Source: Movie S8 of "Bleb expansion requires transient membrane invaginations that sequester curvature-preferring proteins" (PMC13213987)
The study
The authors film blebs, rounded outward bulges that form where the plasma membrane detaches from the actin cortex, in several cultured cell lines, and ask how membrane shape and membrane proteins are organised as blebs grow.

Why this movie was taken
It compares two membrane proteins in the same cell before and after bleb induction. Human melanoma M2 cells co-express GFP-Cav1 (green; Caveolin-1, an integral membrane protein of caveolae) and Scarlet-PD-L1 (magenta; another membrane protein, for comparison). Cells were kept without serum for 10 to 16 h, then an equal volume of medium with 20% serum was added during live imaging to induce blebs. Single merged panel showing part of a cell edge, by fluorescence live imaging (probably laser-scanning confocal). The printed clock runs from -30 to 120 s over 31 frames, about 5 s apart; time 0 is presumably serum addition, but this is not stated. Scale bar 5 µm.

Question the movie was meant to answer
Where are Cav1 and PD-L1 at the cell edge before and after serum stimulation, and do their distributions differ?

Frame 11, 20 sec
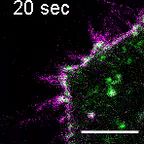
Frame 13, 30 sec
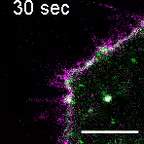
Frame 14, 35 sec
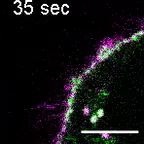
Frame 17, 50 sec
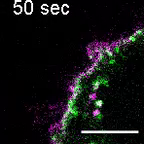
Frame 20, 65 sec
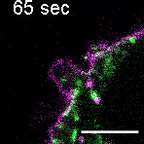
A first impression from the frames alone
PD-L1 sits outside the Cav1 line at future bleb sites before the bulge appears. Seen: from 35 to 50 s the corner carries a small PD-L1-rich patch just outside the Cav1-rich margin. The first bleb emerges there by 55 s, with the patch's former site within its base. The upper cap at 35 s and the lower flank at 45 to 50 s show the same outer PD-L1, inner Cav1 layering before they bulge, while the stretch between the corner and the cap stays mixed and does not bulge then. This goes beyond the notes, which called the corner smooth at 50 s. Inference: a small local detachment, or an out-of-plane bulge, may sort the two proteins up to 20 s before visible expansion, so the offset could predict bleb sites. Residual process roots or a tilted membrane could give the same layering. A global channel shift is less likely because the mixed stretch stays aligned.

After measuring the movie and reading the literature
A PD-L1 spot precedes one bleb's edge
Before 1 of 3 bulges in this movie, a small PD-L1-rich, Cav1-poor spot sits just outside the cell edge; it is most likely the leftover root of a finger-like process, and whether such spots mark where blebs will form is untested beyond a few events.

The first reader saw PD-L1 lying outside the Cav1 line at three future bleb sites for up to 20 s, and proposed an early detachment that predicts blebs. The tests this needs (a cortex marker, z-stacks, many cells) are not available here.

The layering is clear before the bulge at 1 of 3 sites. At the corner, frames 14-17 carry a PD-L1-rich, Cav1-poor spot 0.35-0.6 µm outside the Cav1 ridge, with outer excess 0.38-0.51 against 0.14-0.16 in the adjacent gap. Vesicles show the channels are aligned within a pixel. The cap is already a bulge of both proteins at 35 s, and the lower flank barely differs from its neighbour.

As a site predictor the evidence is mixed. The level of outer PD-L1 does not separate the three sites from shifted positions (p = 0.16; 50 s alone 0.048). Two pre-serum patches are as strong and lasting, with no bleb. Against my reading, the excess rises faster at the three sites (p = 0.034), but this drops to p = 0.13 without 50 s, when two sites are visibly bulging. In the upper half of the corner's future base the change is a fall in outer Cav1, not a gain of PD-L1. That may be early sorting, tilt, or a shift in the traced edge.

The likeliest source of the spot is a filopodium root. The same corner bears a PD-L1 process or loop at 20-30 s, though the edge jumps before 35 s, so continuity is inferred. The bleb at 55 s spans arc 50-72 while the spot lies at 52-56, near one end. Movie S11, with Piezo1 in place of Cav1, holds one clear parallel: a PD-L1-rich spot at 252-269 s is visibly a process root, and at 275 s a bleb appears ending at it. Other S11 blebs also begin beside processes, but processes are everywhere there, and some roots in both movies make no bleb. So I do not claim that roots choose bleb sites.

The paper reports Cav1 exclusion from filopodia and then blebs, and its Discussion links blebs to filopodia-like protrusions. Fig. S4F shows only -20 and 80 s. Blebs expanding from the base of filopodia-like protrusions are already described (PMC3782453). What is left as new is small: one bleb whose neighbouring root is labelled by PD-L1 without Cav1, and an untested hint that Cav1 retreats first.

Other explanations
1. Early local detachment or sorting: about 15%. For: outer excess rises faster at the three sites (p = 0.034); Cav1 signal falls outside the corner's future base before 55 s. Against: p = 0.13 without 50 s; level p = 0.16; raw PD-L1 flat; spot at one end of the base.

2. Tilted or out-of-plane membrane, including a bleb already started outside the plane: about 18% for the corner and likeliest for the cap (diffuse in both channels). Single-plane movie with large focus changes at 5-20 s; untestable here.

3. Channel misregistration or noise: about 2%. Vesicles and gap are aligned; the spot is in four consecutive frames.

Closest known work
Nearest: PMC3782453 (opened, passages), Theileria-transformed macrophages: "membrane blebs expand along existing filopodia-like protrusions, whereby expansion began at the base of the protrusion". Same: bleb starts at a process base. Differs: DIC in matrigel, no sorting markers. Left as new: only the PD-L1/Cav1 label of the root, in 1 event here (and PD-L1/Piezo1 in 1 event in S11).
PMC13213987 (source, opened): same exclusion from filopodia and blebs; no pre-bulge timing.
PMC5532237 (opened, passages): edge geometry predicts bleb sites in Dictyostelium.
PMC3616121 (opened, passages): AQP9 accumulates in membrane before bleb formation; different protein.
PMC9719557 (search opening only): Piezo1 depleted from filopodia.

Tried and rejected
Peak-to-peak offset was too noisy. A script failed and was rerun in another form. My earlier reading of "outward PD-L1 broadening" at the corner's upper half was withdrawn: raw PD-L1 is flat and Cav1 falls. Channel shift rejected. Pre-serum windows rose as fast as the corner's upper half in 4% (frames 1-4) and 0% (frames 2-5) of cases, which goes against a pure noise reading. Processes without a bleb at their root exist: the S8 lower-flank process at 35 s onward and an S11 upper filopodium from about 166 to 223 s. Limits: one cell edge, three sites, post hoc windows, compressed merged video.

